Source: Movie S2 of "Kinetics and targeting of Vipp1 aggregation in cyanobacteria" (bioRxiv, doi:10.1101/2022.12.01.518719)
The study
Vipp1 is an essential protein involved in maintaining and repairing thylakoid (photosynthetic) membranes. The authors follow GFP-labelled Vipp1 in living Synechococcus sp. PCC 7002, both during normal growth and, in other movies, after local laser stimulation.

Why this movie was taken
It shows the Vipp1-GFP signal during growth from the single-cell stage to a microcolony, as a quantitative view of the GFP channel of Movie S1. The strain carries Vipp1-GFP in addition to native Vipp1. Cells grow on an agarose pad at 37°C under red light, without targeted laser stimulation. The single panel is a 3D surface plot made from wide-field fluorescence images: the base is the imaged field (axes 15.0 by 16.1 microns), and height (axis 0 to 7555) and colour ("Fire" lookup table; blue low, red high) both show GFP intensity, so a peak is brightness, not physical height. Chlorophyll is not shown. Frames are 30 min apart; no clock is visible in the frames supplied.

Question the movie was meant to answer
How is Vipp1-GFP distributed within and between cells as the microcolony grows, and does this change over time?

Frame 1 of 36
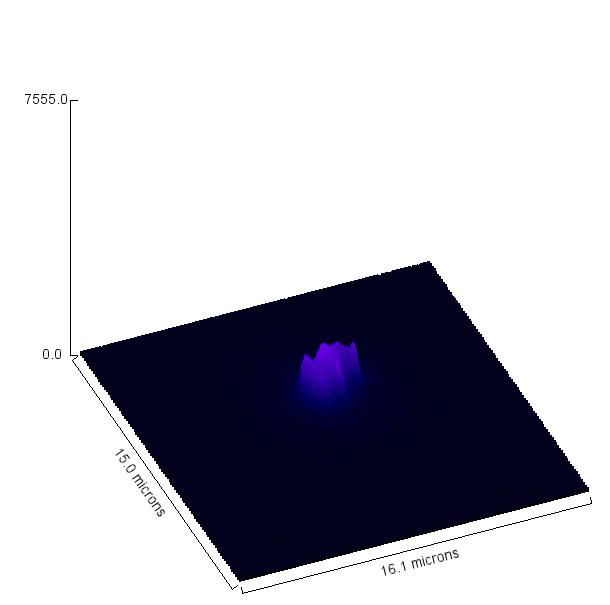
The system is a single Synechococcus cell, a small rod-shaped cyanobacterium whose photosynthetic machinery sits in thylakoid membranes layered inside the plasma membrane. Growing cells must keep extending and repairing these membranes and share them out at division. Vipp1 supports this work. It belongs to the ESCRT-III family of membrane-remodelling proteins, and in other studies it binds lipids and assembles into large rings and rods [PMC8281802, PMC11919686]. In Synechocystis, it is spread evenly at near-native levels and forms puncta near internal membranes under membrane stress [PMC13351666]. With no targeted laser damage here, the movie asks where Vipp1-GFP resides during ordinary growth, whether assemblies form spontaneously, and whether sister cells inherit similar amounts.

At the start, Vipp1-GFP fills most of one cell, about 3 by 2 microns, at a modest level, roughly a fifth of the intensity scale or less. Several crests rise from a broad plateau, and no single site dominates. In the top view of the same cell (Movie S1), the crests coincide with many small puncta, several along the rim, on a bright background. The cell therefore holds numerous small assemblies as well as a dispersed pool, probably after the stress of transfer to the pad. Its signal is also about twice that of a second cell outside this field, so it starts unusually rich in Vipp1-GFP.

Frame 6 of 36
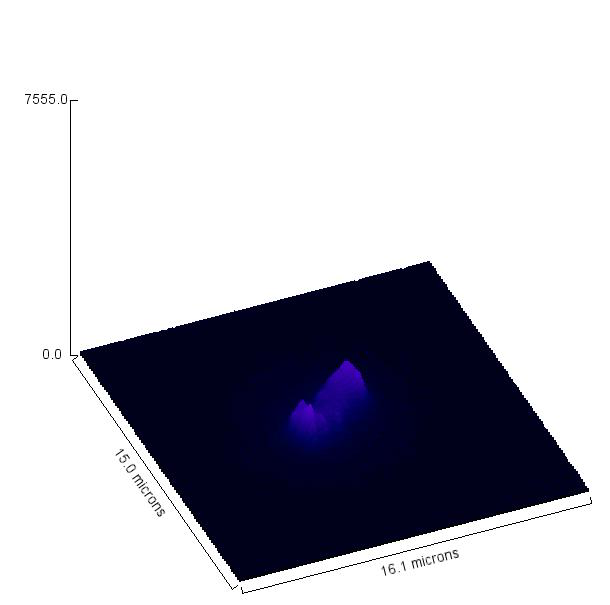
The cell is growing lengthwise and dividing. Over about 2.5 hours it extends from roughly 3.2 to 4.6 microns. The Vipp1-GFP signal stretches from one compact plateau into a longer body, and it now has two unequal domains with a dimmer saddle between them. The saddle probably marks a forming septum, where less cytoplasm and thylakoid would hold Vipp1, because the chlorophyll view of the same cell (Movie S1) shows a waist there. Whether the septum has closed cannot be seen.

The broad Vipp1-GFP signal has fallen by about a fifth as it spreads along the cell, so the protein is probably being diluted into new volume somewhat faster than it is made; bleaching could contribute. The small crests rearrange between successive half-hour samples, including a narrow one near mid-cell that is lost within an hour. This favours a mobile pool with brief assemblies, and argues against a fixed scaffold. One half stays brighter, but whether this is unequal inheritance or tilt out of focus is unresolved.

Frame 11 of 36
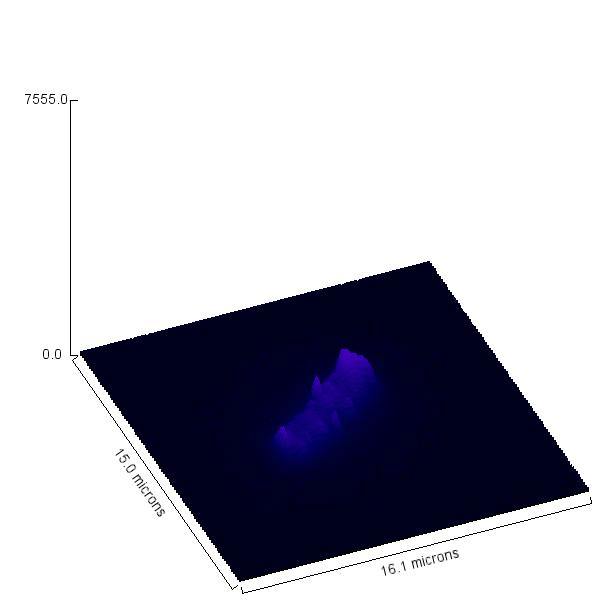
The two joined daughters keep elongating, and the chain grows from roughly 4.6 to 6.7 microns. The broad Vipp1-GFP signal falls only by about an eighth while the area covered by the cells grows by about half, so Vipp1 production probably supplies most, but not all, of what growth demands.

Vipp1 becomes more unevenly distributed. Narrow local maxima multiply along both long sides until several are present at once, then most fade, leaving one on each flank and one near the dimmer end. Their positions change between half-hour samples, which strengthens the case for short-lived or mobile assemblies. In other cyanobacteria, Vipp1 puncta form near internal membranes under stress, and these may be similar. Since no laser damage was targeted, such clusters could form during routine membrane growth or upkeep, although imaging light may contribute.

A narrow Vipp1 maximum soon fills the dim saddle, but the chlorophyll waist beneath it deepens (Movie S1), so division continues and Vipp1 now gathers at or beside the septum, where membranes are being parted. The opposite end remains brighter and broader, so the unequal distribution along the cell axis persists.

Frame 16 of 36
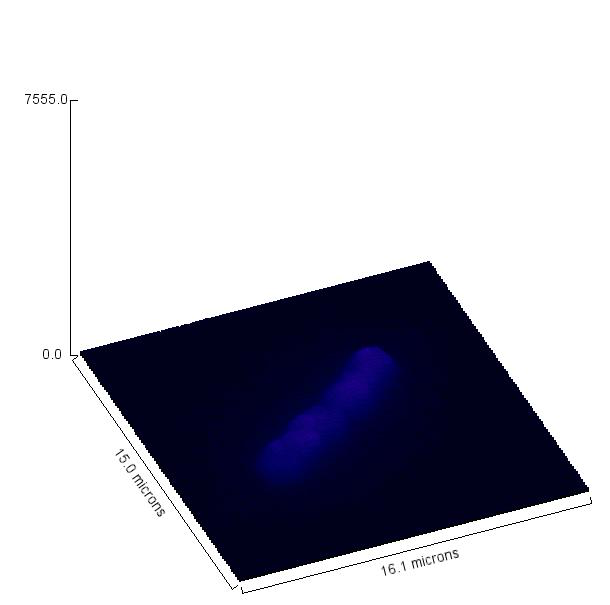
Vipp1 shifts from patchy to mostly dispersed as the end-to-end pair lengthens by about two-fifths, to roughly 9.5 microns. Narrow maxima first occupy the mid-length flanks, then appear near the dimmer end and at both ends. One then stands out on a flank, and now none does. Most prominent maxima are gone or relocated within one or two half-hour samples, so these Vipp1 assemblies probably form and disassemble, or move, within about an hour. Focus drift could hide some of them now.

The broad Vipp1-GFP signal also dims, especially in the formerly brighter half, and is now about half its starting level. A neighbouring cell under the same imaging (Movie S1) loses only about a quarter over the same 7.5 hours, so bleaching alone is unlikely to explain the fall; growth is probably diluting this cell's initial excess. The two halves become more alike, so the earlier imbalance was not a lasting difference in inheritance. A shallow dip between them matches the chlorophyll waist of the first division. Each half now has a waist of its own, so the second round of division is under way.

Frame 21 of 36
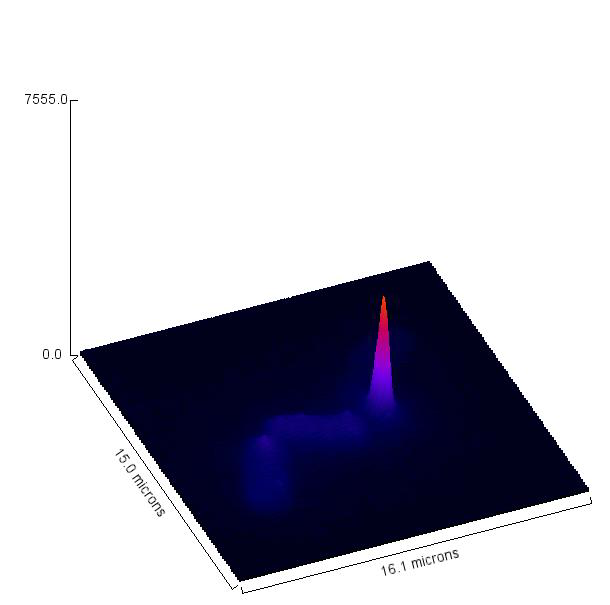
Vipp1 switches abruptly from a mostly dispersed state to one dominant assembly in the far half of the chain, near its junction with the other half. A peak of nearly three-fifths of the intensity scale appears within one 30-minute sample, brightens slightly over the next, then declines partly but persists for at least two hours. It therefore differs from the earlier hour-scale maxima.

The rest of that half empties of dispersed Vipp1 over the same two samples, beyond its own waist to the far tip, so Vipp1 was probably recruited from one still-shared cytoplasm into a large assembly on the flank of one prospective daughter. Its chlorophyll stays steady and in focus (Movie S1), which argues against tilt or general failure of the cells. Stressed or damaged thylakoid could be the trigger, but nothing here reports damage, and aggregation could look similar. The neighbouring half keeps its broad signal, so the septum between the halves probably already blocks exchange of Vipp1.

That neighbour lengthens and bends into two arms, now meeting at a sharp angle, so it has probably divided. A small Vipp1 maximum marks this junction in the latest sample, too recent to show whether it lasts.

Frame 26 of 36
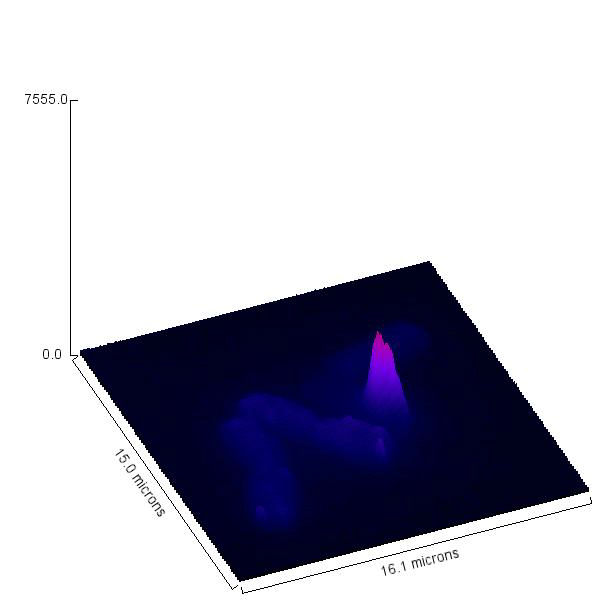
The long-lived Vipp1 accumulation spreads out instead of simply dissolving. Its peak falls from just under half to under one-third of the scale, mostly in the first 90 minutes, then holds while its base broadens to nearly two microns and its crest becomes uneven. Lower peak brightness therefore need not mean lost protein. Vipp1 may be loosening into several assemblies or extending along a membrane; the top view (Movie S1) shows it lengthening from about 1 to 1.6 microns along the cell's side. At this size, a single compact oligomer is less likely.

Beside it, the emptied bodies become clearer and extend farther. They keep their chlorophyll and grow, and their faint Vipp1-GFP begins to rise, so they are probably making new Vipp1, although part of the rise could be glow from neighbours. One of them briefly forms a small maximum at about 12 hours, gone by the next sample, so these cells have not lost the capacity to cluster Vipp1.

The two other arms also lengthen, and one develops a waist that may mark division. Their Vipp1 stays mostly dispersed, with small maxima along flanks and near ends that usually last one sample, including a sharp one near a cell end. Brief clustering thus continues alongside the persistent accumulation.

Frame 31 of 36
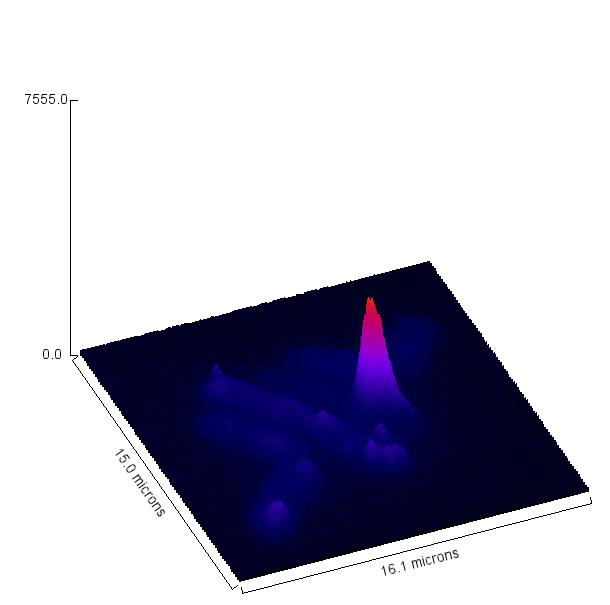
Vipp1 concentrates again at the persistent site, reversing the apparent loosening. Its peak climbs for about two hours, from just under one-third to nearly half the scale, then slips slightly as the uneven crest narrows to one dominant tip. The base stays broad, with a shoulder, so clusters may have merged or recruited more Vipp1, though refocusing could contribute. The emptied bodies beside it, which arose from the same half of the chain, keep extending. Their dispersed Vipp1 continues to recover slowly but remains below that of the other arms, so the large accumulation was not shared equally at division and its sisters appear to rebuild their own pool over hours.

In the other arms, the waist I flagged becomes a sharp bend between two segments, strengthening the case for division. Brief maxima appear on opposite flanks at mid-arm, then relocate. At the arm end nearest the bright site, however, Vipp1 clusters in every sample, changing shape and number. This tempers my one-sample lifetime: individual clusters may turn over while that pole, perhaps rich in thylakoid edges, remains a favoured site. Latest, the outermost segment gains maxima near both ends.

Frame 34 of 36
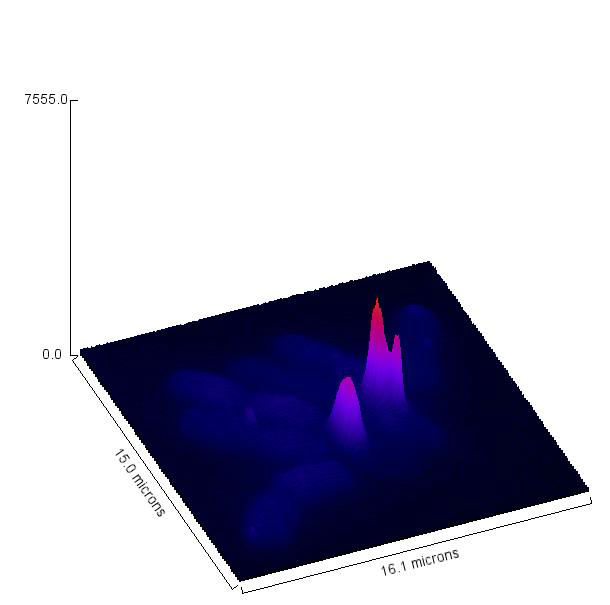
A second cell now undergoes the same switch as the first: Vipp1 gathers into one dominant assembly. Within one half-hour sample, a sharp peak of roughly two-fifths of the scale appears beside the persistent site, toward mid-arm from the clustered arm end. As it rises, those end clusters vanish and the end segment dims, suggesting recruitment from small assemblies and the dispersed pool of the same cell. This weakens my idea that the pole is a lasting favoured site. As this cell divides, one daughter is left with the assembly and the other nearly empty (Movie S1), repeating the first case. The new peak then drops to just under a third and widens but persists, echoing the first site's early decline. Local membrane stress or aggregation remain possible causes.

At the older site, the shoulder resolves into a second crest while the main tip stays similarly bright. It therefore probably contains at least two assemblies, separating or refocused.

In the unaffected arms, Vipp1 becomes smoother at an unchanged broad level, with only faint, shifting maxima, so production there now keeps pace with growth. The arms show clearer constrictions between rounded segments, consistent with continued division despite the uneven distribution of Vipp1.

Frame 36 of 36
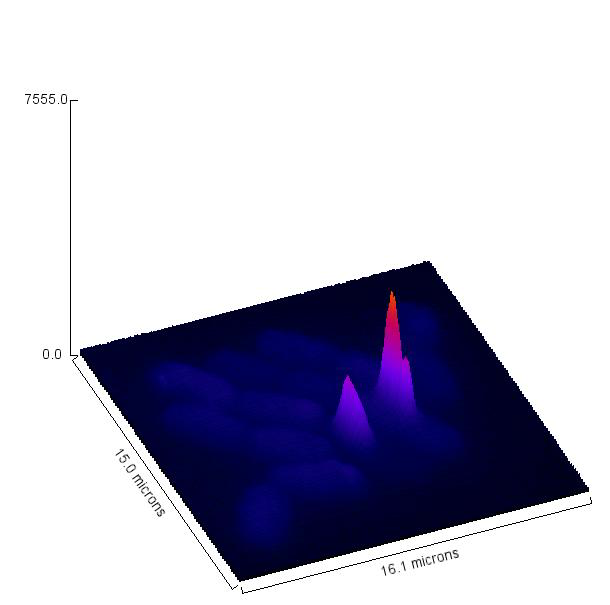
The colony ends with Vipp1 in two coexisting states: two long-lived accumulations and a dim, mostly dispersed pool in the other cells. Over this last hour the older site's main tip brightens slightly, to about half the scale, while its second crest sinks to a shoulder. Continued separation of two assemblies now looks less likely; Vipp1 may be shifting between them or merging, although cell rotation or focus could produce the same change. The newer site holds near a quarter of the scale and sharpens from a rounded top to a point. It has now been present for two hours, beyond most brief maxima.

Elsewhere, faint maxima come and go at cell ends within single samples, so small-scale clustering continues. The sisters emptied by the first event have regained much of the dispersed level of the other cells, while the sister emptied by the second is still nearly dark. The colony now has sixteen cells, equal to four rounds of division, and covers about the same area as the neighbouring colony, which made no large accumulation (Movie S1). Growth therefore neither requires a large accumulation nor visibly suffers from one, though untagged native Vipp1 may sustain the dim cells. What triggers the accumulations, whether membrane stress, aggregation or something else, remains unresolved.

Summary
Vipp1 maintains thylakoid membranes. In other studies it binds lipids and assembles into large oligomers, so its GFP signal reports how much is dispersed and how much is gathered. Over 17.5 h, one Synechococcus cell grows into sixteen cells, identified with the chlorophyll view of the same colony (Movie S1). At 0 h Vipp1-GFP forms an uneven plateau at about a fifth of the scale or less, with many small puncta. Through 7.5 h the broad signal falls by about half as the cells lengthen and divide, while small clusters on flanks and ends usually move or vanish within an hour. By 8 h one site abruptly gathers Vipp1, reaching nearly three-fifths of the scale as the two joined daughters that share its cytoplasm empty. This accumulation broadens and dims by 12.5 h, concentrates again by 14.5 h, and persists to the end. Its emptied sisters keep growing and slowly regain dispersed Vipp1. Between 15 and 15.5 h a second large accumulation forms nearby, empties its own cell, and also lasts. Early dimming is probably growth diluting an initial excess, since a neighbour under the same imaging faded far less; after about 8 h the unaffected cells hold a nearly steady level.

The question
Largely answered. Vipp1-GFP is unevenly distributed, and the unevenness changes over time. Within cells, puncta on a dispersed background (frame 1) give way to brief peripheral, end and septal clusters (frames 6–15), then to an almost even spread (frame 16). Large, lasting accumulations follow (frame 17 onward; a second from frame 32). Between cells, accumulation leaves one daughter with most of the Vipp1-GFP and its sister almost none; the first sisters recover over hours (frames 22–36), while the second remains nearly dark. The movie cannot locate peaks relative to thylakoids or show what triggers them. Wide-field focus limits protein totals, and 30 min sampling limits cluster lifetimes. Native Vipp1 is invisible.

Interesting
1. Vipp1 may switch states by nucleation or condensation. Both large peaks rise within one sample as the dispersed signal of the same cell, and only that cell, collapses. Purified Vipp1 (IM30) forms liquid-like condensates, proposed as stress hubs [PMC13351666]. Fairly sure of recruitment, unsure of the physical state. Test with faster z-stacks, integrated GFP per cell, and photobleaching recovery to separate an exchanging assembly from an inert aggregate.

2. Large accumulations pass to one daughter, and the sister rebuilds its pool. The first persists for 9.5 h while emptied sisters grow and recover. This could retain a repair site or confine aggregated protein; the tagged copy is extra, so excess protein is a concern. Fairly sure of the pattern, unsure of its purpose. Test by adding a chaperone marker, comparing sister growth, and repeating with Vipp1-GFP as the only copy.

3. The second accumulation forms beside the first, but in the other half of the family tree. A state inherited only within the first cell's branch is therefore unlikely; local stress passed between touching cells, or chance, could explain it. The neighbouring colony, under the same light, made none in 17.5 h, so imaging light alone was not sufficient. Low confidence from two events. Test by mapping onset against distance and kinship in many colonies, while varying red light and imaging dose.

